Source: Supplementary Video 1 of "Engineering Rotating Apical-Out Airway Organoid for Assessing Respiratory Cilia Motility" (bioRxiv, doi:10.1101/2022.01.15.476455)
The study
The authors grow airway organoids from human airway basal stem cells, about 500 cells per well, on a cell-repellent surface without surrounding extracellular matrix. They examine the tissue's polarity and ciliation, and look for ways to assess the motility of airway cilia, including under drugs and in patient cells.

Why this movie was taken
It is part of the basic description of the organoids. It shows an organoid on day 21 of 3D suspension culture in differentiation medium (PneumaCult-ALI), not embedded in gel. No drug treatment is stated, and the donor is not given for this movie. Single panel, apparently transmitted light in colour, with no fluorescent marker. The smaller objects around the organoid are not identified by the paper. No clock, scale bar or labels are visible in the two frames supplied; frame interval and magnification are not stated for this movie. The file has 1147 frames.

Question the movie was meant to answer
Is ciliary activity visible in a day-21 organoid kept in suspension, where is it, and what, if anything, does the organoid as a whole do over time?

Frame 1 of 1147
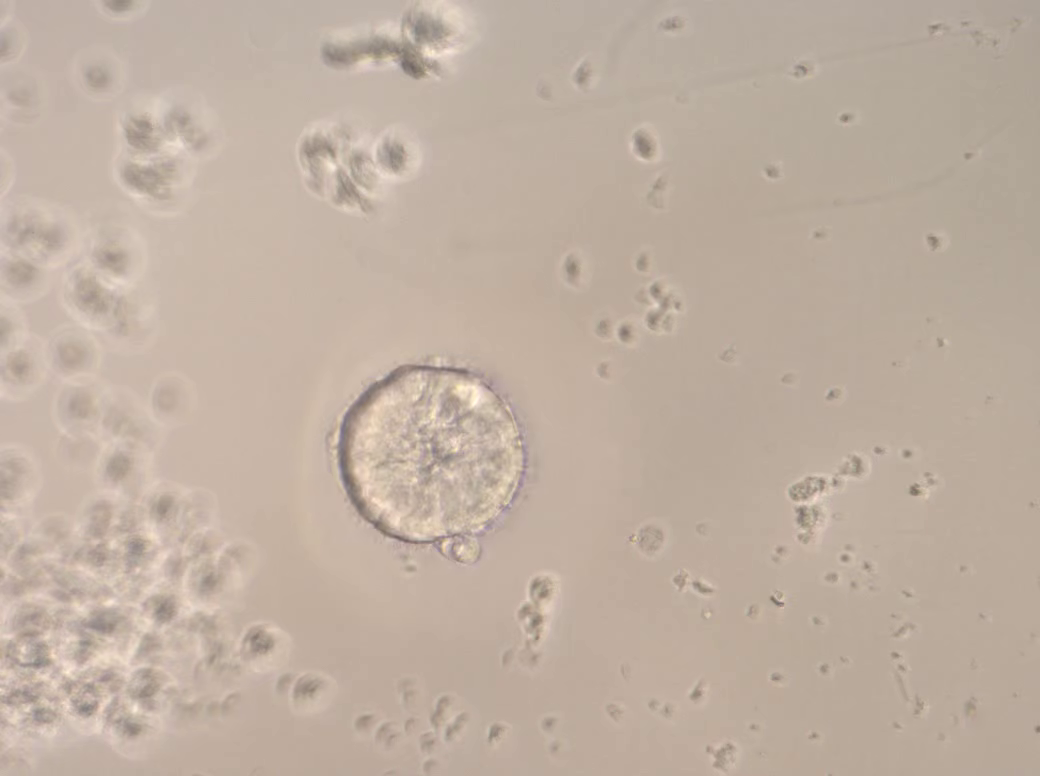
The organoid is a ball of human airway epithelium, grown from basal stem cells and kept for 21 days in differentiation medium, long enough for such cells typically to produce multiciliated and secretory cells. In the airway, each multiciliated cell carries hundreds of motile cilia on its apical face, where axonemal dynein uses ATP to slide microtubule doublets and bend the cilia, moving mucus. Epithelia embedded in gel usually place their basal side against the matrix and enclose the cilia in a lumen; without matrix, the apical side can instead face the medium. Cilia on the outside of an unanchored organoid would push directly on fluid, so an uneven or coordinated beat could turn or carry the whole tissue, which is what the movie can test.

At the start the organoid is compact and nearly spherical, with a smooth, continuous boundary that suggests a cohesive epithelium. Faint radial striations converge toward its centre, probably elongated cells or their borders, and no open lumen is evident. Parts of the outer surface bear a fine fringe, consistent with outward-facing cilia, though mucus or adhering debris could look similar and a still cannot show beating. One or two rounded cells or blebs cling to the margin and may serve as landmarks for rotation. The loose rounded bodies nearby are probably shed or unincorporated cells.

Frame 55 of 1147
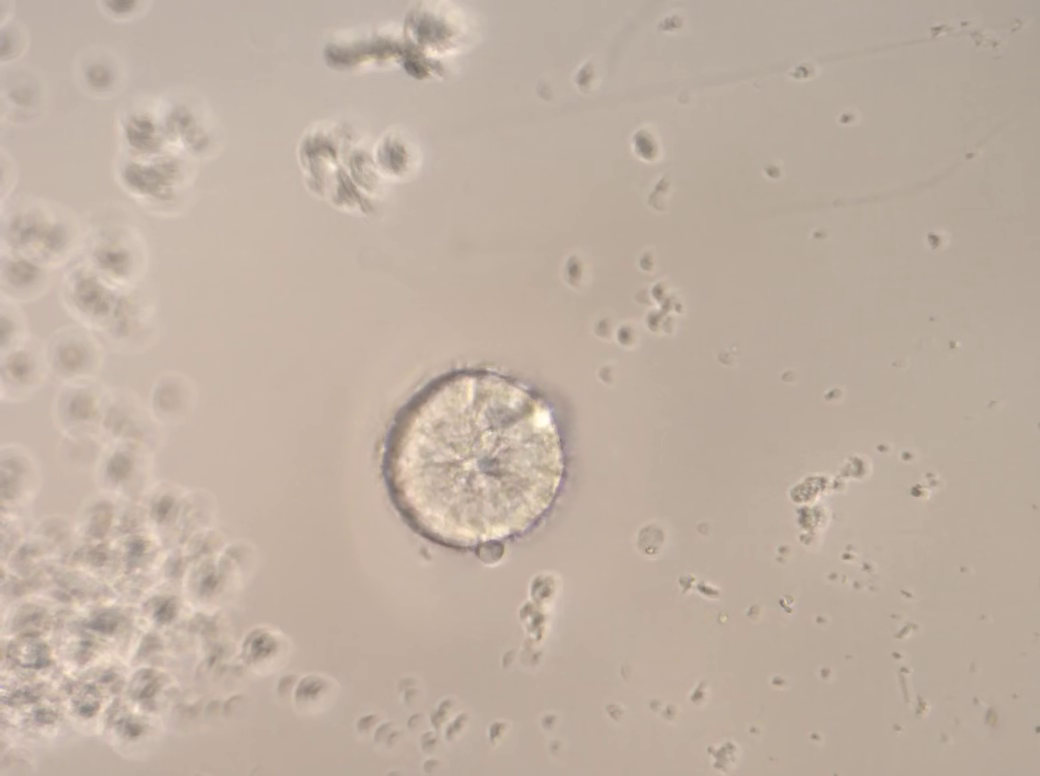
The organoid is travelling and turning as one body, which suggests that cilia on its outer surface are propelling it. It glides steadily away from the crowded loose cells by about a quarter of its diameter, while most neighbouring cells hold their places, so stage drift cannot explain the movement. A bright patch within its outline shifts clockwise toward the margin and the attached cell or bleb slips slightly the same way. The radial striations also change around a darker centre, and the attached body changes appearance, so the organoid is probably rolling out of plane as well as turning, though a focus change could contribute.

Because the outline stays round, crawling by shape change is unlikely; uneven dynein-driven beating around the surface would give net thrust and torque. The fringe persists on part of the edge, but beating itself is not resolved. Passive flow remains possible if the neighbours are stuck to the well, though a few small particles nearby move only slightly.

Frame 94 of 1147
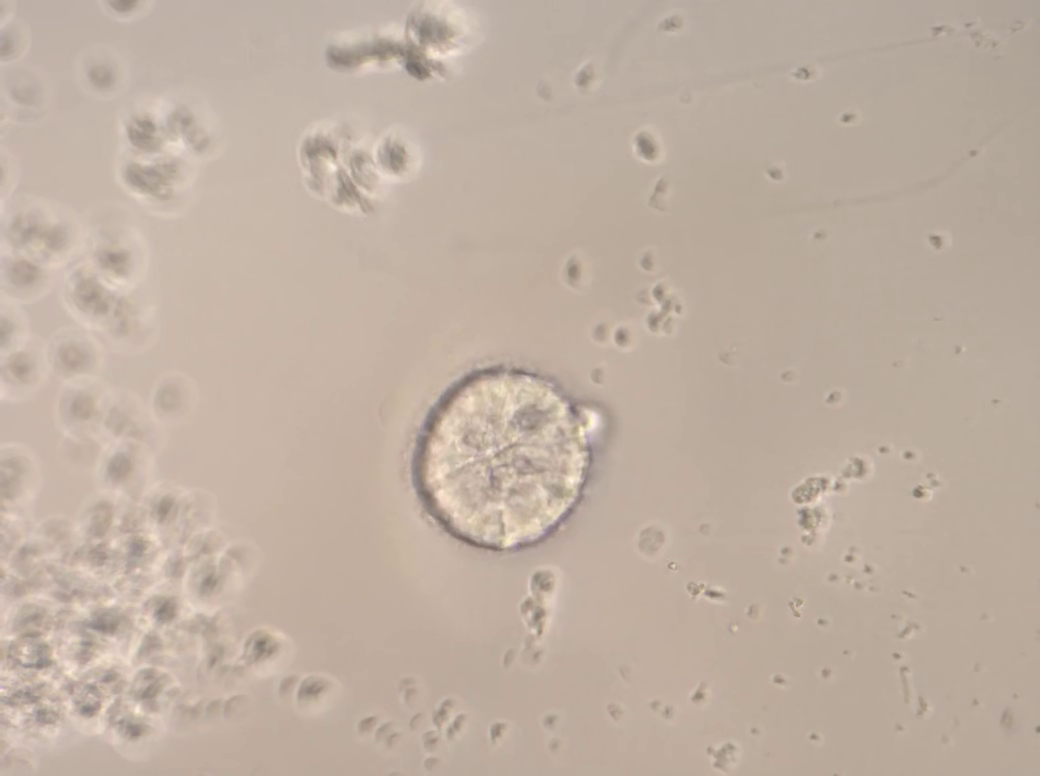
The organoid keeps gliding away from the crowded loose cells and now mainly rolls out of plane. The body attached at its lower edge slips inside the outline, while the bright patch on the far side emerges as a knob on the margin. That patch is therefore probably another attached cell or bleb seen over or through the tissue. The radial pattern meanwhile gives way to an oblique seam, probably a different set of cell borders.

The organoid advances by about a sixth of its diameter and stays nearly round, then slows near the end of the interval and begins to bend toward the short chain of cells. One small particle just ahead of it drifts slightly back toward it while some others shift away, which weakens uniform passive flow and suggests local currents. Outward-facing cilia that beat unevenly could drive those currents and both the roll and the glide. A fine fringe remains visible, but individual strokes are still unresolved.

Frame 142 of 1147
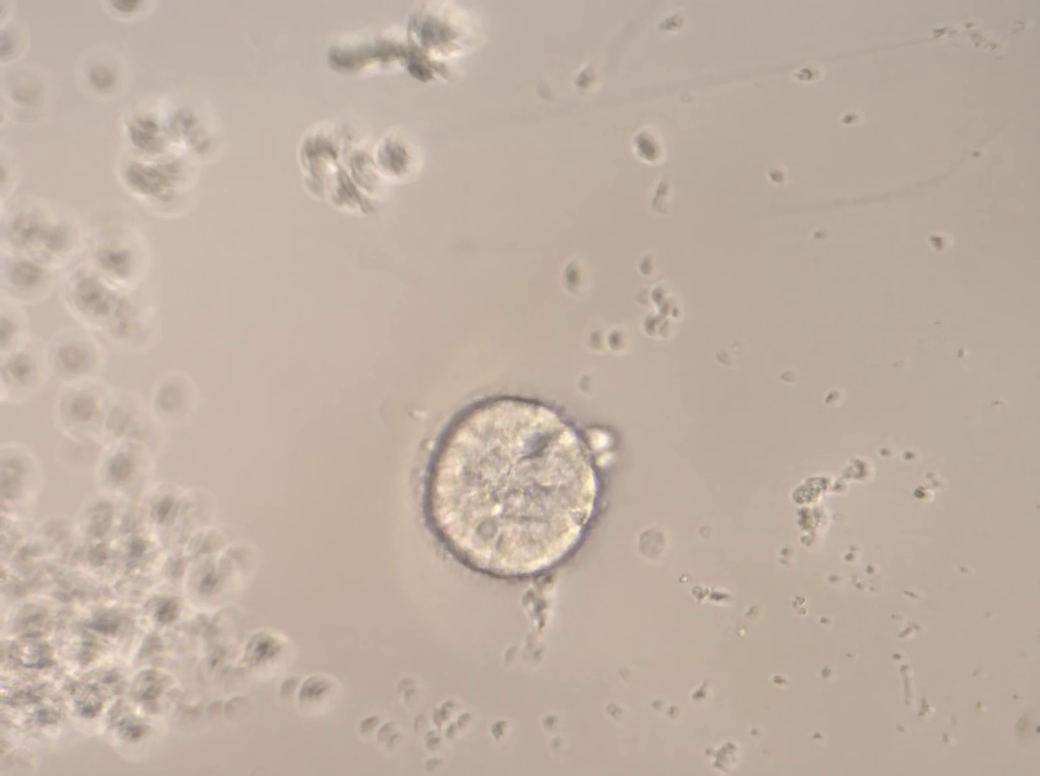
The organoid turns by roughly a right angle, from gliding away from the crowded loose cells to gliding toward a short chain of cells, so the direction of its drive changes even though the drive is sustained. It covers about another sixth of its diameter, a little slower than before, and rolls as it goes. The seam fades and an oval body moves inward from the leading edge, while the attached knob stays at the flank and resolves into two rounded bodies. Rolling forward about an axis near that knob would explain both, although the oval barely moves relative to the dish and could be a loose cell seen through the tissue. Such rolling would also carry uneven ciliated patches to new positions, which could bend the path.

Small loose cells close behind drift toward the organoid, specks on its forward flank shift away, and more distant cells hold still. Flow therefore seems local to the organoid, which favours propulsion by outward-facing cilia, though any moving sphere displaces nearby fluid. Its leading edge now overlaps the chain without visibly pushing the far end, so it probably passes over it. The marginal fringe persists, but ciliary strokes remain unresolved.

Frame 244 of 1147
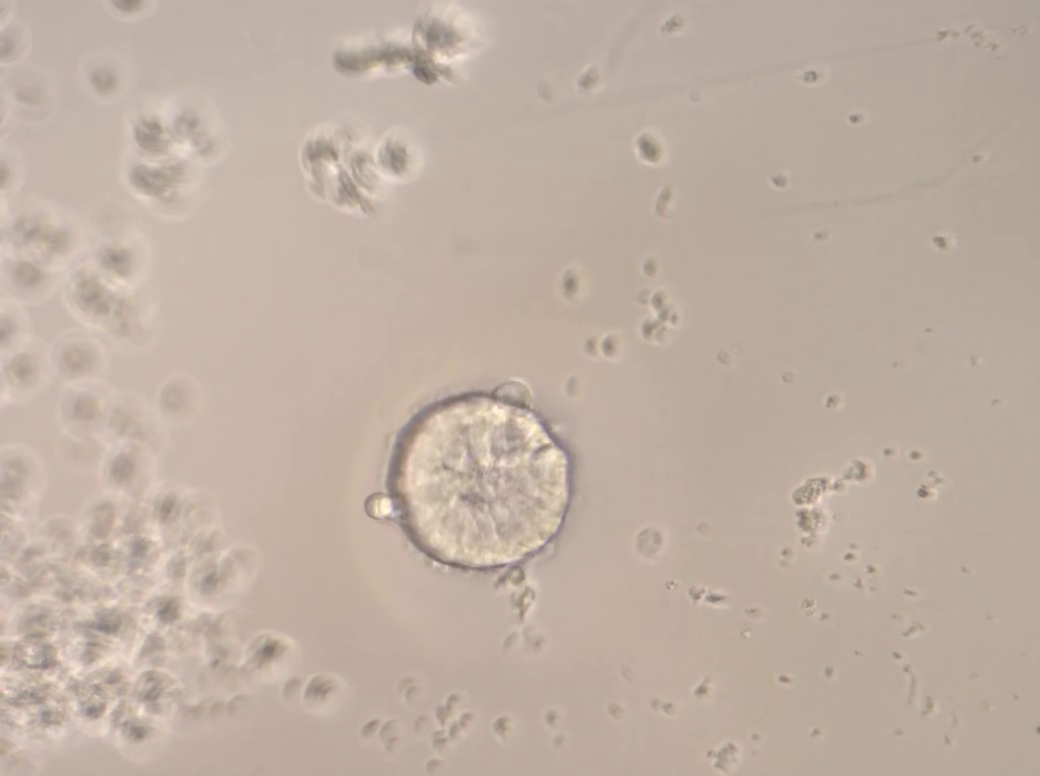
The organoid stops its earlier advance and reverses, so its drive changes direction rather than simply persisting. It edges forward a little, then moves back toward the crowded loose cells by about a fifth of its diameter, pausing on the way. As it does so, the paired attached bodies travel counterclockwise from flank to top, and the radial striations replace the seam.

The oval body seen inside the outline probably slides outward to become the new knob on the opposite flank. That makes it an attached cell or bleb carried by out-of-plane rolling, not the loose cell I allowed for earlier.

As the tissue rolls, ciliated patches with different strength or beat direction would probably point differently and redirect its thrust; contact with the chain could also deflect it. The nearest chain cells swing aside and then follow the retreating organoid while the far end stays put, suggesting contact or local flow. Ciliary strokes remain unresolved.

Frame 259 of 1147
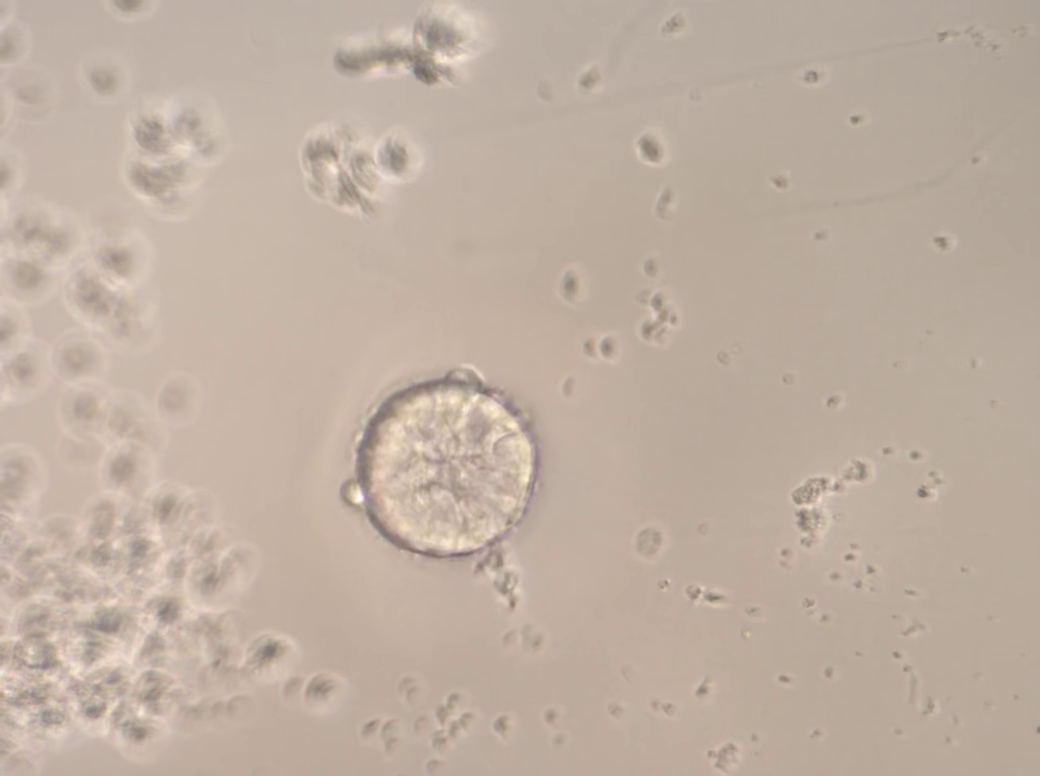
The organoid continues its retreat toward the crowded loose cells, so the reversal is now sustained travel. It covers about a fifth of its diameter, roughly three times more per frame than its early glides, though without a clock this need not mean stronger ciliary beating.

The organoid also keeps rolling as a unit. The knob on its leading flank sinks into the outline, the paired bodies on top shift slightly in the direction of travel, and a notch in a flattened part of the trailing edge opens into a curved crease inside the outline, probably a cell border or fold turning into view. Rolling in the direction of travel would explain all three.

The nearest chain cells trail after the organoid while those beyond stay put, and specks behind drift slightly toward it. Mucus or adhesion could tow the chain; wake or ciliary flow could draw both. Outward-facing cilia remain the likely drive, but their strokes are unresolved.

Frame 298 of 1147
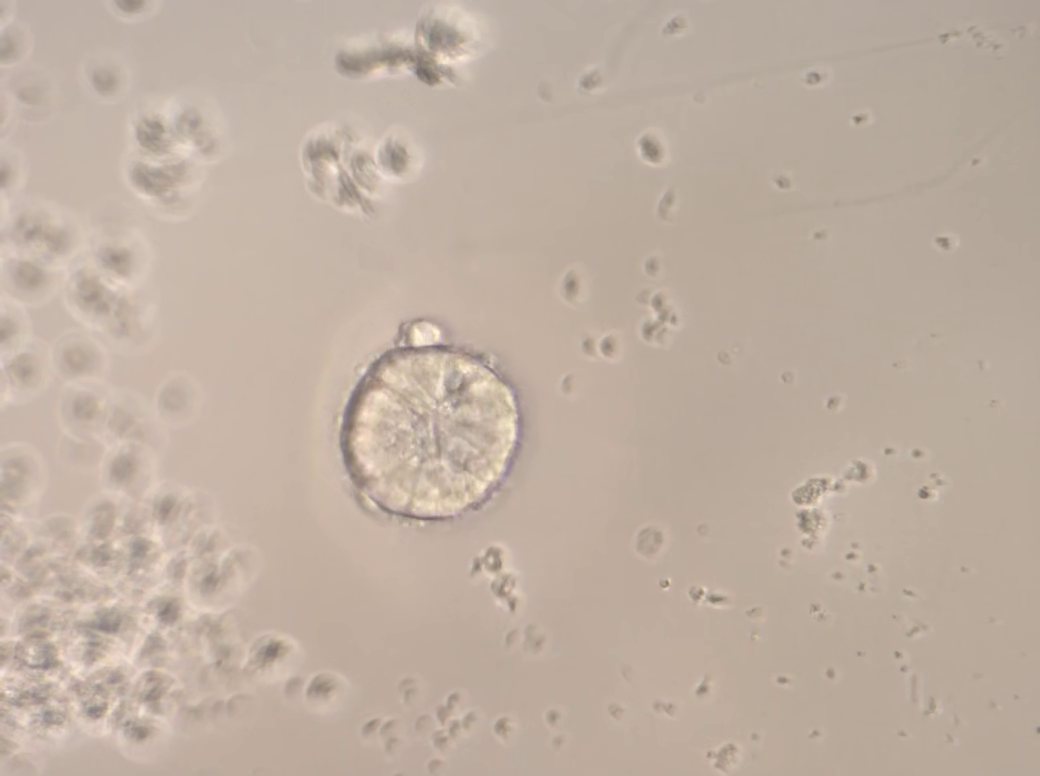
The organoid keeps travelling but veers, moving directly away from the chain and past the crowded loose cells rather than into them. It covers another fifth of its diameter over more than twice as many frames, so its net speed has fallen. It now turns mainly in the image plane: the paired bodies on top, the knob on its flank and a dark spot inside the outline all shift counterclockwise. Some rolling continues, because the pair rises into full profile while the flank knob sinks into the margin, and the internal striations reorganise around a short central line.

Turning about a steep axis would probably carry ciliated patches to new headings and bend the path, though changed beating could do the same. The nearest chain cells are left behind, and a clear gap opens without stretching the chain. A lasting mucus tether, which I allowed for, now seems less likely than brief contact or local flow. Individual ciliary strokes remain unresolved.

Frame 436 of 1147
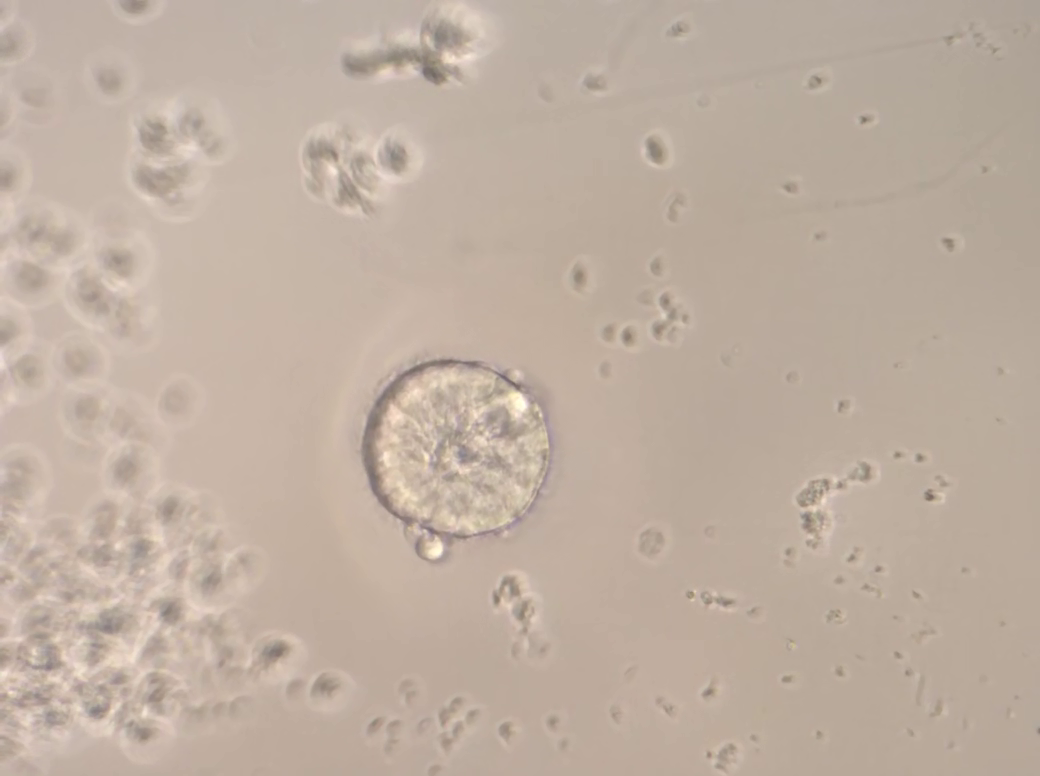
The organoid reverses once more, and nearby cells now give better evidence that it drives its own currents. It first moves about a quarter of its diameter further from the chain, rolling so that the pair on top sinks inward and the opposite flank knob emerges as two rounded bodies. It then drifts back toward the chain and obliquely away from the crowd, slowing at the end. Rolling also slows: those lower bodies barely shift, while a bright patch, probably the former top pair, slides clockwise toward the far flank.

The nearest chain cells and several on another flank move outward both before and after the reversal, while distant cells hold still. Wake alone should draw chain cells after a departing sphere, so outward-facing cilia are probably pumping fluid, though recoil of the chain could contribute. As rolling reorients uneven ciliated patches, thrust would change direction without the beat stopping. Strokes remain unresolved.

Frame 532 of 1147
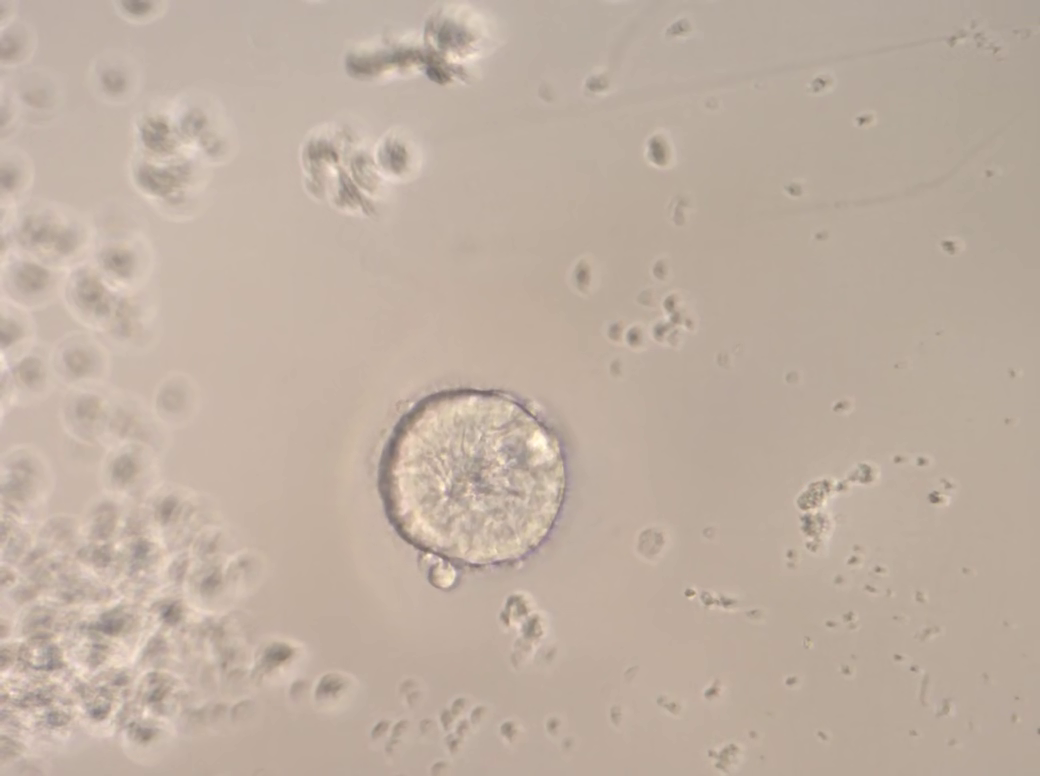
The organoid keeps gliding toward the chain but hardly turns, so its cilia can probably deliver net thrust while their torques nearly cancel. It covers about a sixth of its diameter, almost stalling partway before moving on more obliquely away from the crowd. The paired bodies on its lower flank keep almost the same place on the margin, and the bright patch opposite slips only slightly clockwise. With so little turning, the stall and new heading may owe more to changed beating, or to drag and currents near the well floor, than to the reorientation of ciliated patches I favoured before.

Because the tissue now holds its orientation, its surface can be compared from frame to frame. The outer fringe flickers in patches, most strongly on the trailing flank, while other stretches of the same margin stay quiet. Movement confined to the fringe fits beating cilia outside the epithelium better than passive carriage, although single strokes and their rate are not resolved and mucus stirred by cilia could add to it.

The nearest chain cells recede across a persistent gap, without visible contact, while a single cell on the flank stays put. Fluid transmits that push, but an advancing sphere would displace them too, so this does not separate pumping from displacement.

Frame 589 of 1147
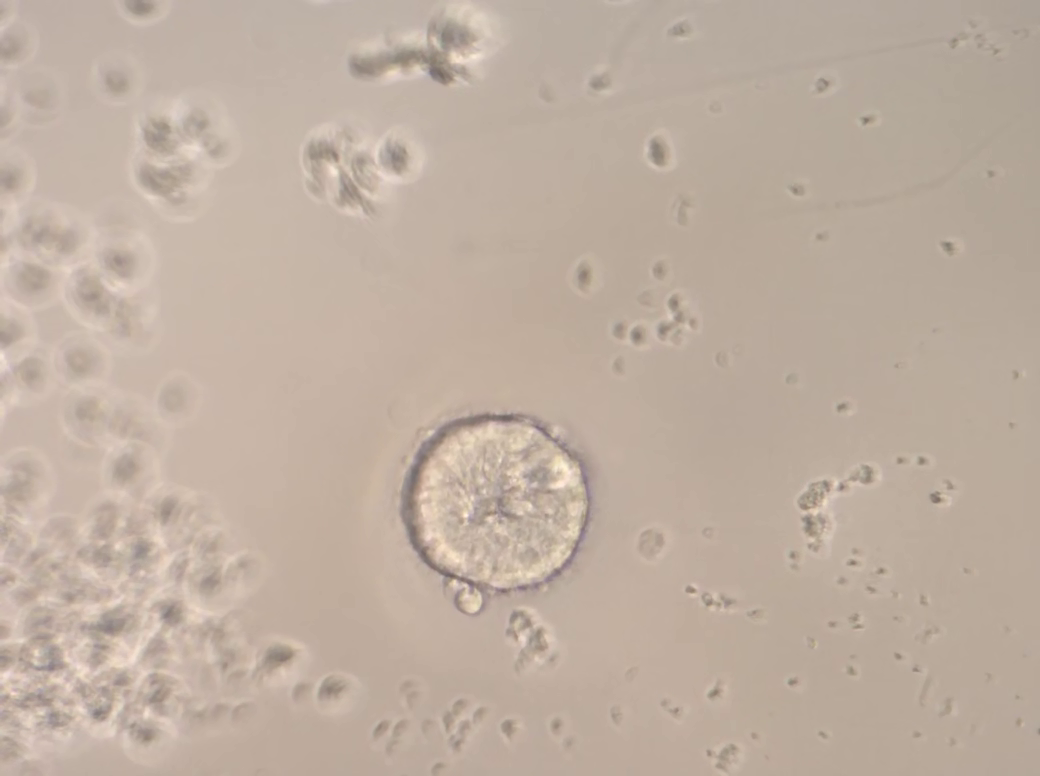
The organoid glides steadily on the same diagonal course while holding almost one orientation, so its cilia are probably supplying continuous thrust with nearly balanced torque. It covers about a fifth of its diameter without the earlier stall. The paired bodies and opposite bright patch travel with it and barely change place, whereas the central striations sharpen and the patch softens, so a slight roll or focus change is possible. The outer fringe keeps flickering in the same patches of the margin, again mainly on the trailing flank, so the activity belongs to fixed parts of the tissue surface, as ciliated patches would.

At this scale viscous drag stops a body almost at once, so sustained gliding needs sustained force or flow. A sphere rolling along the floor or swept by shear would normally turn more, which favours self-propulsion. Recovery of speed at the same orientation also supports varying beat, drag or nearby currents over reorientation of ciliated patches.

The small cell clump just ahead shifts forward by about a third as much, without visible contact, and the gap narrows; the flank cell stays put. Displaced fluid alone could do this. Individual strokes remain unresolved.

